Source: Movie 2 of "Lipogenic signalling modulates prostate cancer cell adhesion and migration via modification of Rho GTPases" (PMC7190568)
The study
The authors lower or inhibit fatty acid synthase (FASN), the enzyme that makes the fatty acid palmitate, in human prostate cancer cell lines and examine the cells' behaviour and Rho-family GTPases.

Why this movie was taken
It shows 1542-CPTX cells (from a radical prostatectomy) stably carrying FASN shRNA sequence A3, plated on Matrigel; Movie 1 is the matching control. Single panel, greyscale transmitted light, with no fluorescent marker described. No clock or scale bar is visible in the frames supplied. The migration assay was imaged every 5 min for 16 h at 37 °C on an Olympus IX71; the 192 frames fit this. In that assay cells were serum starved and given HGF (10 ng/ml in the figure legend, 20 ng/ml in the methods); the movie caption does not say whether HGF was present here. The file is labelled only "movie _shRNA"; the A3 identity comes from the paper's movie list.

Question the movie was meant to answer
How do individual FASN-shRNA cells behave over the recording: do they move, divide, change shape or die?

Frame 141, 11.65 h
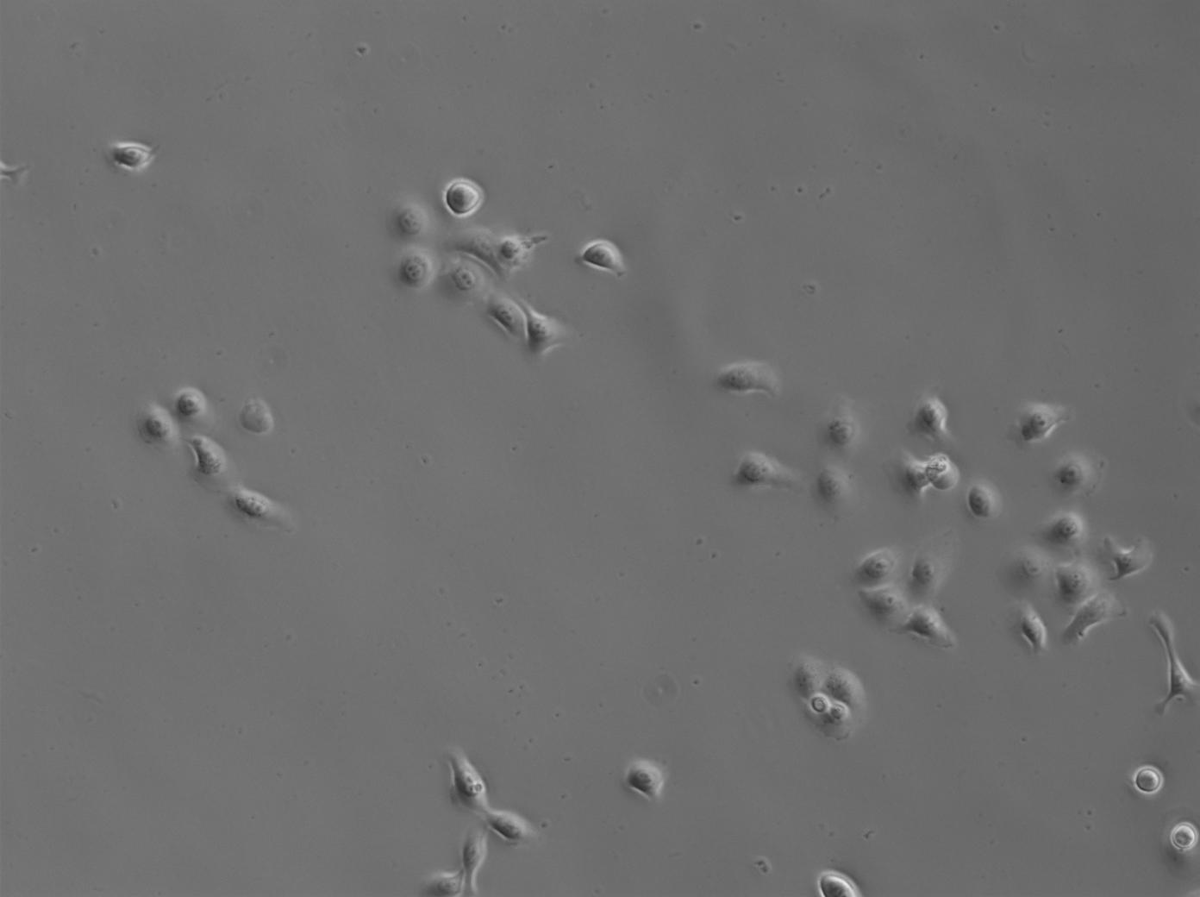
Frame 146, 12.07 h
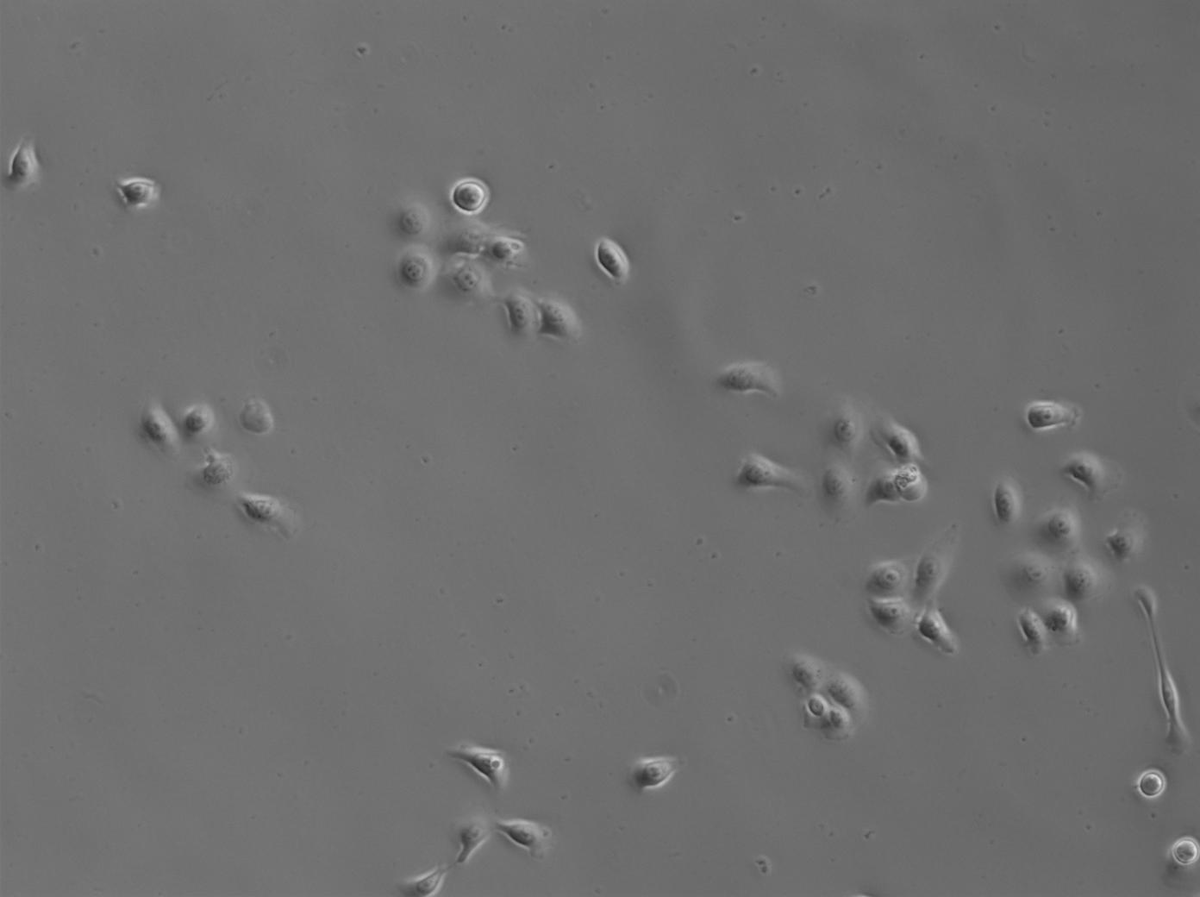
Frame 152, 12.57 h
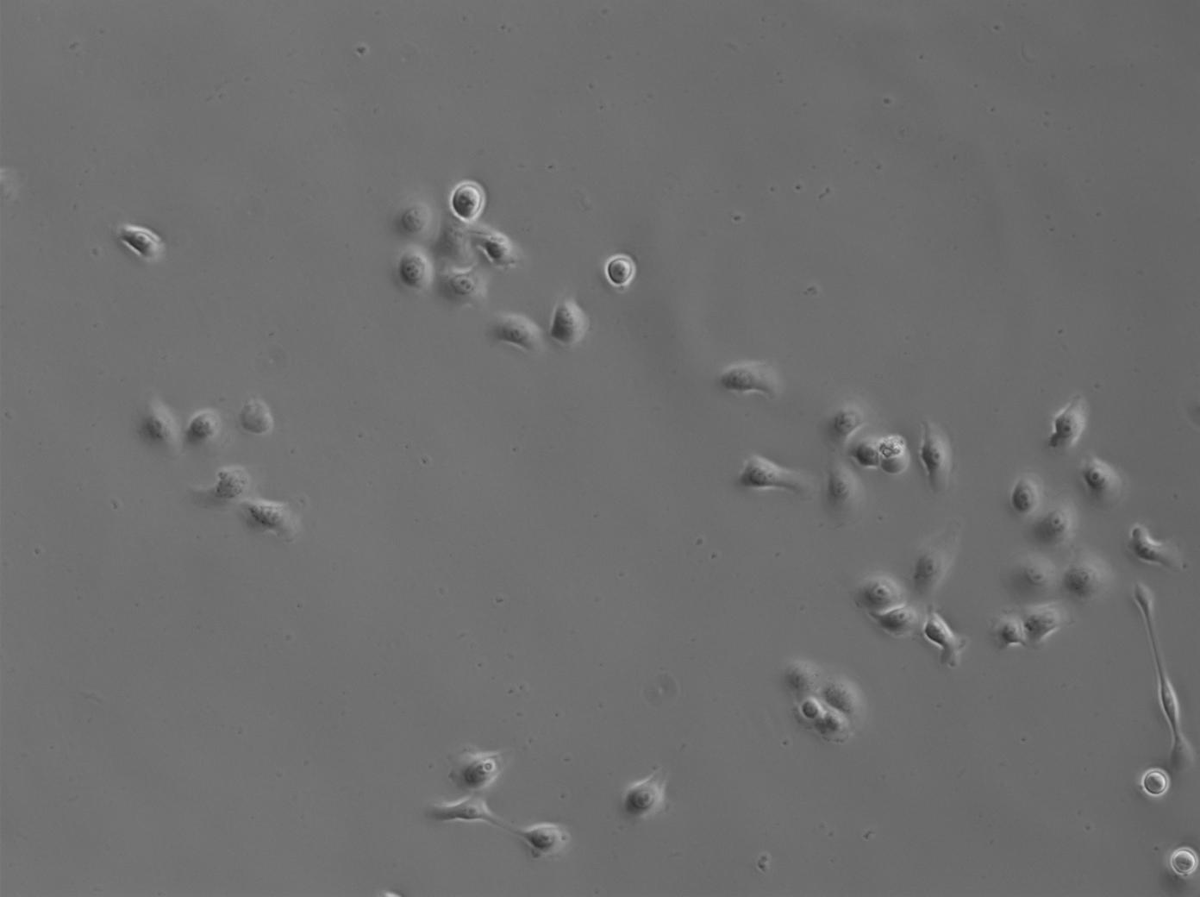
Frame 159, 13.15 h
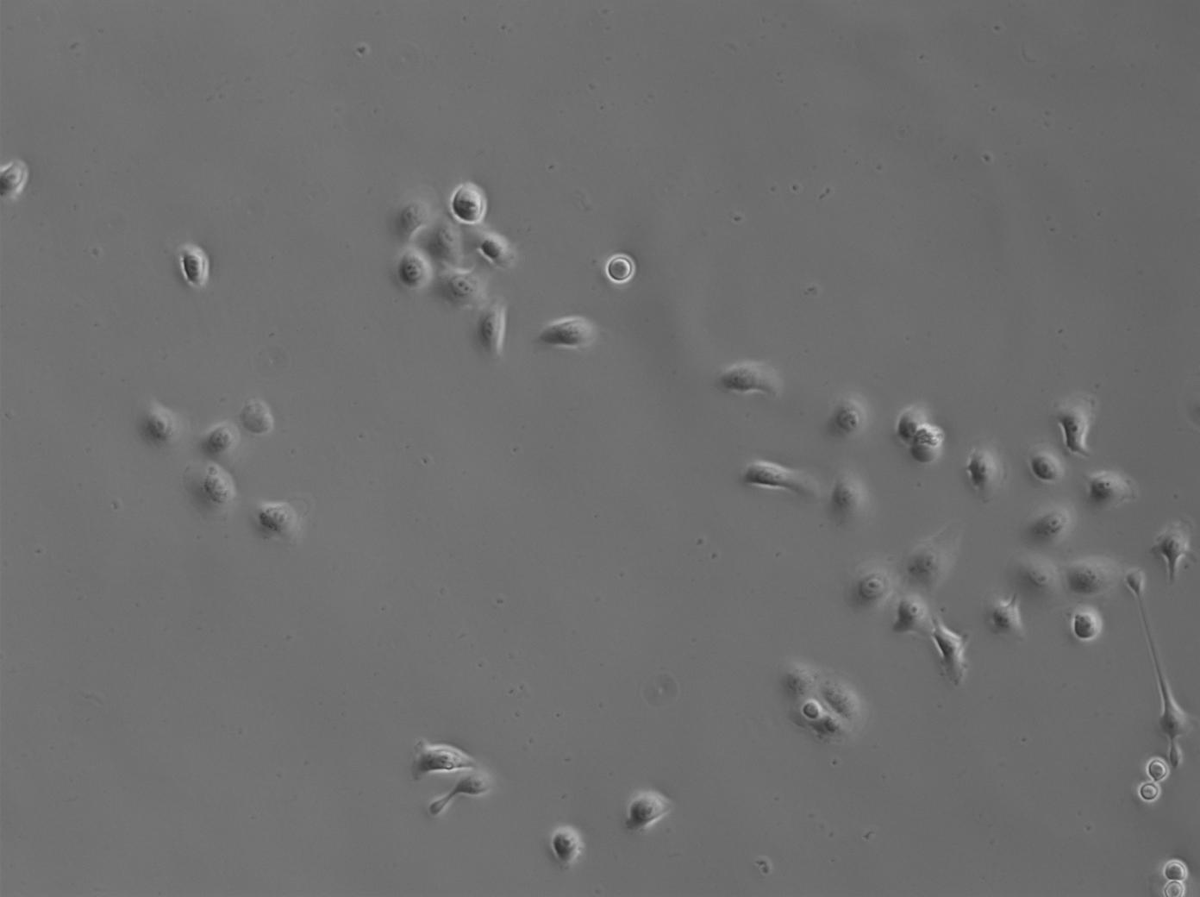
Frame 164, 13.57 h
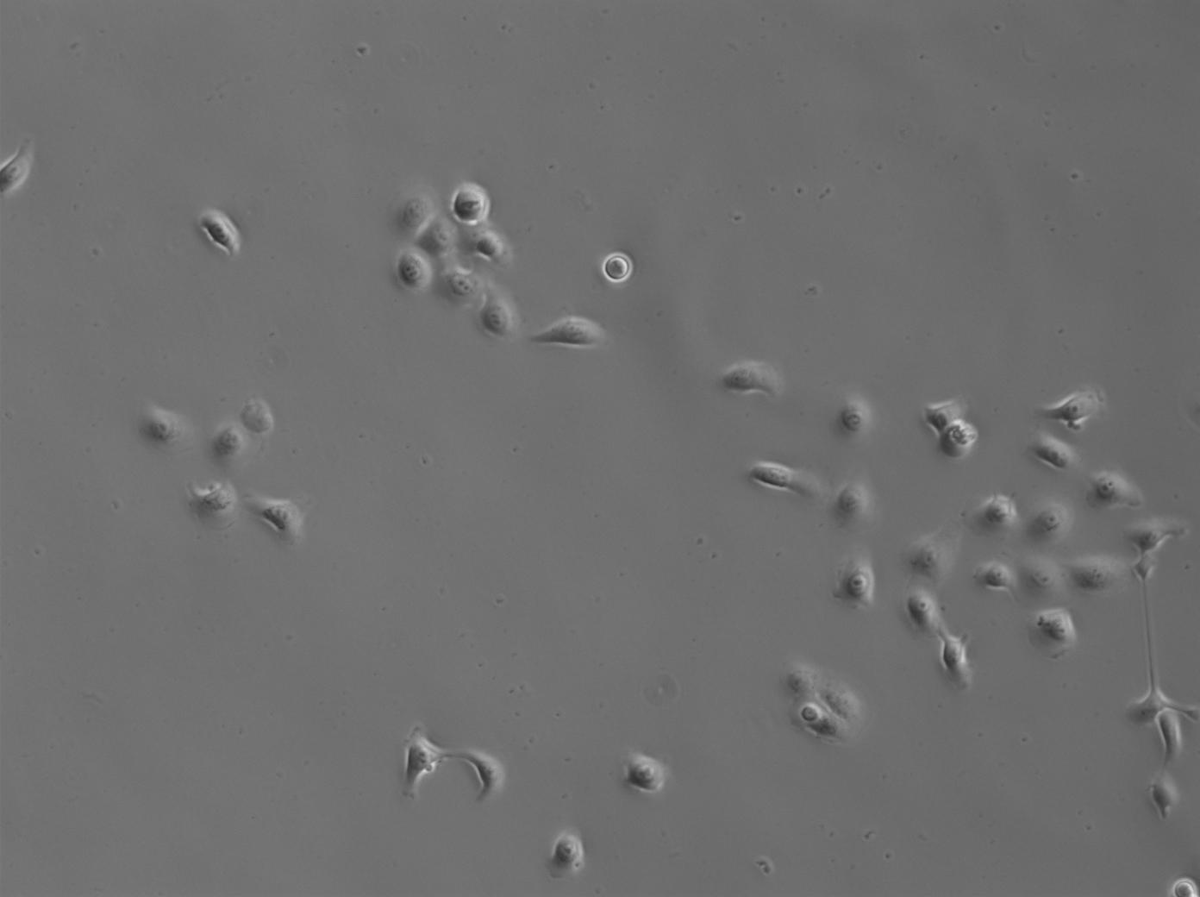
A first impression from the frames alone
A cell rounds like a mitotic cell for about three hours, then respreads as one cell. Seen: it goes from spread to a refractile sphere at about 11.4 to 11.5 h, turns oval by about 14.15 h, loses its smooth outline by about 14.7 h and spreads undivided by 15.9 h. A neighbour that rounded about an hour later divides normally. Known: cells held by the spindle checkpoint can slip out of mitosis without dividing and become tetraploid. Inference: slippage or failed cytokinesis fits, but no chromosome marker shows that it entered mitosis, and long reversible contraction is possible.

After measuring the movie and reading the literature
Large cell enters mitosis, respreads without visible division
One large prostate cancer cell with lowered FASN rounds up, loses its visible nucleus, holds a dark T-shaped figure (probably chromosomes) for about an hour and a half, and then flattens again with no division seen before the movie ends.

The first reader saw a cell that rounded, stayed round for about three hours and spread again undivided, and could not say whether it entered mitosis. This rests on one cell, without a DNA marker, z-stack or DNA content, and only a few frames follow its respreading.

Seen: before frame 136 the cell is flat with a clear nucleus and nucleoli; in 137-139 these fade, and by 141 it is rounded with a bright rim. From about 150 a compact dark figure forms, settling by 158 into a T that lasts to 175. A neighbour shows a straight bar for about 40 minutes and cleaves at 171. The focal cell's halo is about 41 px across against 32-37 px in 7 of 7 other cells measured. My reading, an inference, is mitotic entry in an enlarged, perhaps polyploid cell, possibly on a three-poled spindle. Against the last part, two other long-rounded cells had irregular or cross-like figures and still cleaved.

How it left is undecided. At 176-177 the T becomes a bar with a parallel stripe, the cell elongates across it at 183-185, and by 187-192 it is flat with one blurred dark centre. The stripe does not widen and no furrow appears, which favours slippage; the sudden change and elongation favour failed cytokinesis. Profiles could not decide, and a hidden daughter is not excluded.

It is 1 of 14 mitosis-like rounding events in this movie. None of 19 control events followed to cleavage failed, but those were chosen by a seen cleavage, two more were still round at the end, and at least two detections were not followed. Nothing here ties the event to FASN. Rounding to cleavage took a median 85 min in nine shRNA cells and 50 min in nineteen controls, not significant (p=0.094); a later log-rank gave 0.009 without the focal cell. Timing was unblinded, one field each, and the ranges overlap.

The parts of the source paper I opened report lower proliferation and no apoptosis, not division failure; Figs 2, 3, 5-7 and supplementary pages 2-4 were not viewed. Nearest known, oesophageal cancer cells hold a broad plate up to three hours and slip. C75 raises G2/M in prostate cells while orlistat does not. What remains new is one example in these cells and a reason to time mitosis blind with labelled histone in control, A3, A4 and palmitate-rescued cells.

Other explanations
(1) Reversible non-mitotic contraction, about 10%: would need an intact nucleus; the nucleus and nucleoli vanish and a plate-like figure forms, though rounding alone could blur a nucleus. (2) Second daughter hidden by overlap or out of focus, about 15%: the cell touches a neighbour, a small lobe appears at 183-185, and control daughters do stack; against, the lobe merges back by 187. (3) Tilted, bent or incompletely aligned bipolar plate, about 35%: T is stable for about 17 frames, but there is no marker, and cells that cleaved also showed irregular figures. (4) Light damage, serum starvation or HGF: shared with the control if conditions matched, which the caption does not state. (5) Artefact: neighbours in the same frames look normal and no jump is seen in consecutive frames.

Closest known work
Nearest opened: PMC8257792 (passages): oesophageal cancer cells hold a broad metaphase plate up to 3 h without anaphase, then a nucleus reforms (11% of FLO cells, n=18); multipolar spindles also occur. Same: arrest length, undivided exit. Differs: labelled DNA, cell type, no FASN. PMC6721694 (passages): live-imaged slippage, cytokinesis failure and multipolar divisions through polyploidy; heat-induced. PMC5847545 (passages): CoA synthase knockdown prolongs mitosis and causes cytokinesis failure and multinucleation; different enzyme. PMC4253440 (passages): in prostate cancer cells the FASN inhibitor C75 raises S and G2/M, but triclosan and orlistat raise G0/G1, which goes against a general FASN-mitosis effect. Lead from memory only, searched by title and not found: a report that de novo fatty acid synthesis is needed at mitotic exit to complete division; if right, a FASN link to failed division is already known. Left as new: one example in 1542 shFASN cells, and an unproven timing difference.

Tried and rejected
A ring-filter detector gave no output. A threshold detector found rounded cells but also migrating cells, especially in the brighter control movie, so events were chosen and checked by eye; some control detections were not followed. It tracked the focal cell as rounded only for 139-171. Radial-profile diameters jumped between rings and were dropped. A kymograph drifted onto the neighbour near the end. Profile minima could not separate two chromatid masses from one mass plus cell edge. The sphere in the same cluster, round for about 10 h, blebs at 124-125 and reattaches undivided, with no plate seen: not counted. A control pair that seemed to fuse at 77-79 is better read as overlapping daughters, as a second cell reappears beside the sphere.

